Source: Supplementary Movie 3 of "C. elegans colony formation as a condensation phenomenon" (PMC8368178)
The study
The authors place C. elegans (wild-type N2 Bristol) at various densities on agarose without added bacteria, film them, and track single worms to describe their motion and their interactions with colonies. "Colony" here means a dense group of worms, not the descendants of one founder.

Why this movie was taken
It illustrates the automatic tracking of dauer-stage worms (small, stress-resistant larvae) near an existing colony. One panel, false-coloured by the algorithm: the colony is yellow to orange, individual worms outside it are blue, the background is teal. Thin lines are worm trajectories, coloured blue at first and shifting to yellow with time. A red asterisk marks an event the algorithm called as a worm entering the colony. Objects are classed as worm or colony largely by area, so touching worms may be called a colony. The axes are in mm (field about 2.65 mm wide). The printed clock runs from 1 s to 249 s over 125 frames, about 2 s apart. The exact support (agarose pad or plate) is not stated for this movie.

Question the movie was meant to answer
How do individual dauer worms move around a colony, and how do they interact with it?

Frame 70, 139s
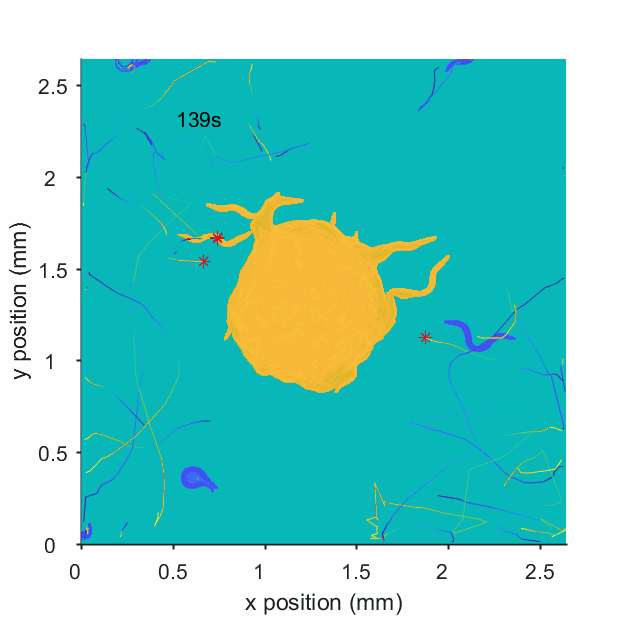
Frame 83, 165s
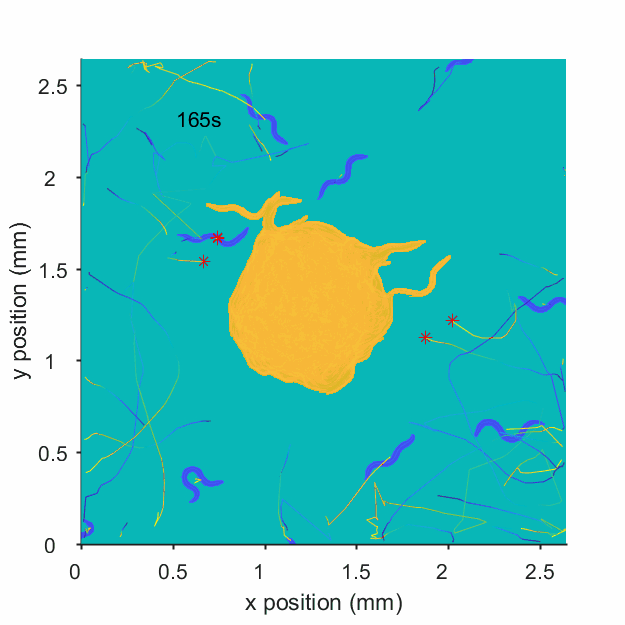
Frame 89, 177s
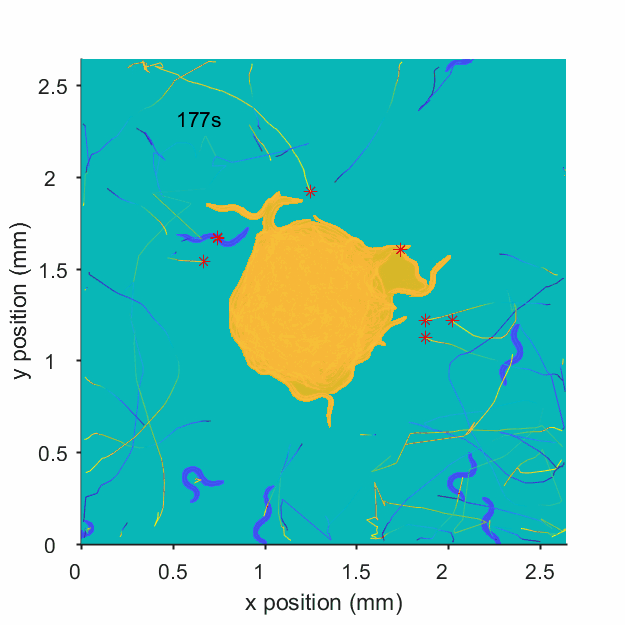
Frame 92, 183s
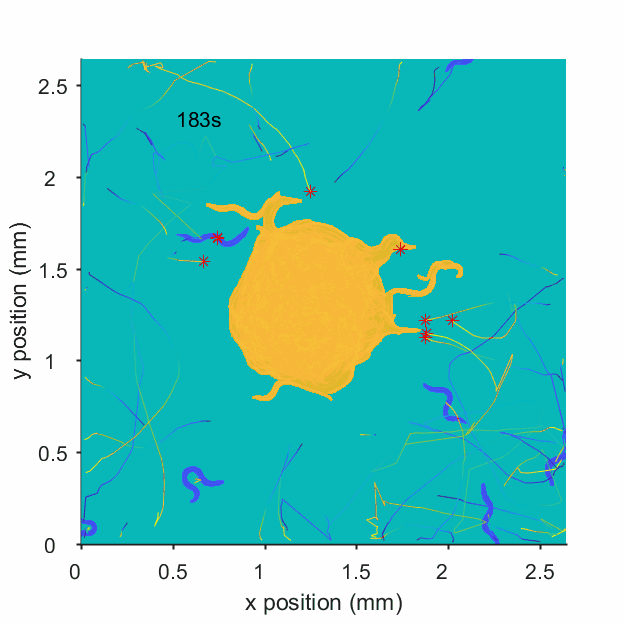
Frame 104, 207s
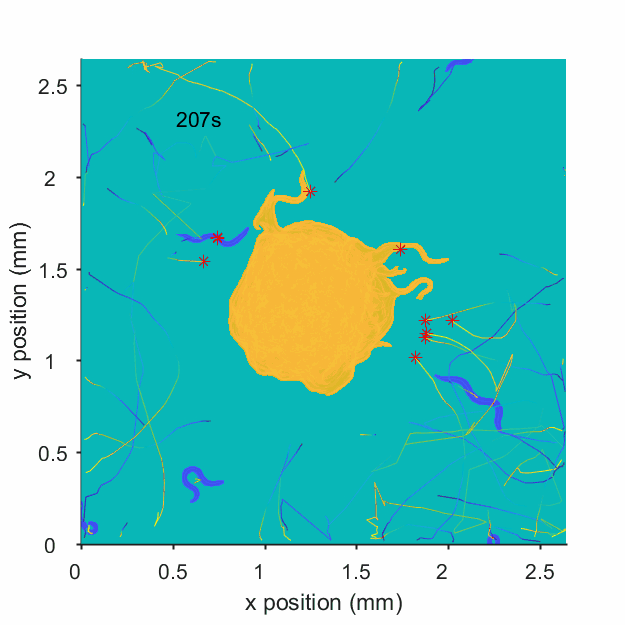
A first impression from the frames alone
Several long-still dauers become active within about 90 s of each other. Frames: the two protruding residents opposite the former rester hold nearly the same posture from early in the movie to about 165s, then curl, extend, bridge and part from about 169s. The forked stalk on the upper-left rim barely changes from 47s to about 185s, then lengthens on one side, and its long arm is gone by 213s. The upper-edge rester starts moving around 127-149s. The coiled rester opens at 151s and leaves after 219s. The former rester and a worm at the far upper edge stay still. Inference: arousal may spread between dauers through contact, vibration or a gas or chemical cue, or a shared outside stimulus such as light, vibration or drying may lift many from sleep-like rest. Independent bouts could also overlap by chance. The earlier notes treat these awakenings one by one. If real, resting around a colony would be partly collective.

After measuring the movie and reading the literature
No sign that resting dauer worms wake together
Still worms at six places around one colony did start moving, but their ten starts were no more bunched than chance would give and at least three followed contact with another worm; so few events could reveal only a strong group effect.

Do resting dauers around this colony wake together? In this one film nothing shows that they do, but the film could reveal only strong coupling. Of ten departures from a held posture, at six sites, seven fall in the fullest 90 s window; chance gives 6.3 (p = 0.37). Joint timing gives p = 0.21, and a fully synchronous control is detected. Had seven of ten shared a window, I would have found it only 46-61% of the time. One count leans the other way: the last departures of all six sites fall within 90 s (p = 0.037-0.062), a choice made after seeing the film that favours late times.

The movements are real; the first timetable is not. The edge worm first extends at 75 s, and a second worm joins it. The coil moves at 55 s after a worm crawls past, stirs at 141 s and leaves after 219 s. The right-hand residents do not start as a pair: the upper leaves its posture at 165 s; a worm crawls on the lower from about 177 s, and the lower clearly gives way at 193 s, with slight tip dips at 183-185 s. The stalk had already changed at 47 s. Two still worms stay put throughout.

Touch plainly matters at times. Three of ten departures follow contact, five could not be cleared of it, and two had no visible mover within about 0.5 mm. Those two belong to one worm. Against a rule that touch always wakes, the lower resident kept its posture through a visit at 141-143 s. I therefore claim no field-wide wake-up, not full independence.

Cause is untested. The false colour hides illumination; still worms show no shared jolt; gas and chemical cues have no readout; sleep itself is inferred. The other movies cannot help: adults every 45 s or so, or sparse fluorescent worms every 12 s.

The source paper reports runs, stops, slowing in colonies and exchange rates, with no wake timing in the text and Figs 2-4 that I examined. Nearest known work: starved dauers sleep a median 92% of the time, dependent on RIS (PMC6264389). What would be new is timing between neighbours, and that is the part without support.

Next test: score departures and contact lengths over the authors' deposited recordings against shuffled times. This film alone is best read as ordinary rest bouts ending separately, sometimes by a nudge.

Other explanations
A. Arousal passed by contact. For: 3 of 10 departures clearly follow contact, and up to 5 more could (above). Against: in 1 of 1 clear brief visits (141-143 s) the lower resident kept its posture (0.96-0.97), and 2 of 10 departures (one worm) had no near mover. Local nudging is likely and fits the best explanation; a wave passing from worm to worm across the field about 6%. The former rester is not evidence against it: its nearest movers stayed at least 0.11 mm away, so it was not seen to be touched.
B. Shared light, vibration or drying. Against: no common centroid step, departures over 172 s, 2 still worms unaffected. Illumination is not readable in false colour and there is no lamp or stage log, so this is untested rather than excluded. About 5%.
C. Gas or chemical cue. Untested; no readout. About 4%.
D. Segmentation: touching worms or filled loops coloured as colony. Accounts for the filled 'bridge' and blurs worm identity in the stalks (rule). The movement itself is real.

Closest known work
PMC6264389 (opened, passages) is nearest: starved dauers sleep in RIS-linked bouts, median sleep fraction 92% wild type, 2% without RIS. Same: long stillness broken by movement in unfed dauers. Different: recordings described as individual, no colony, no timing between neighbours. Left as new: only the question of timing between neighbours, for which this movie gives no positive evidence.
PMC8368178 (source, opened): exchange of worms with colonies; no wake timing.
PMC6379388 (opened by word search with no match; opening of abstract seen): worms form moving networks; not about rest as far as seen.
PMC7057961 (abstract only): brief movement after mild mechanical or light stimulus, then quiet for tens of seconds. A lead for the coil, which moved at 55 s and was still by 71 s; not tested.
PMC4495980 (abstract only): touch and other sensory neurons arouse locomotion.

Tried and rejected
Frame change in boxes as sole measure: passing worms and the rim contaminate it. Total field activity has three broad rises (about 45-65, 165-180, 220-230 s) and is confounded by how many worms are in the field; not taken as common waking, not fully excluded. Last departure per site: post hoc and late-biased, reported anyway. Nearest-mover values near 0.03 mm can be the worm's own movement. Two statements in my first draft were wrong and are withdrawn: that the lower resident's silhouette stayed at 0.96-1.0 to 191 s, and that the former rester spoke against contact.

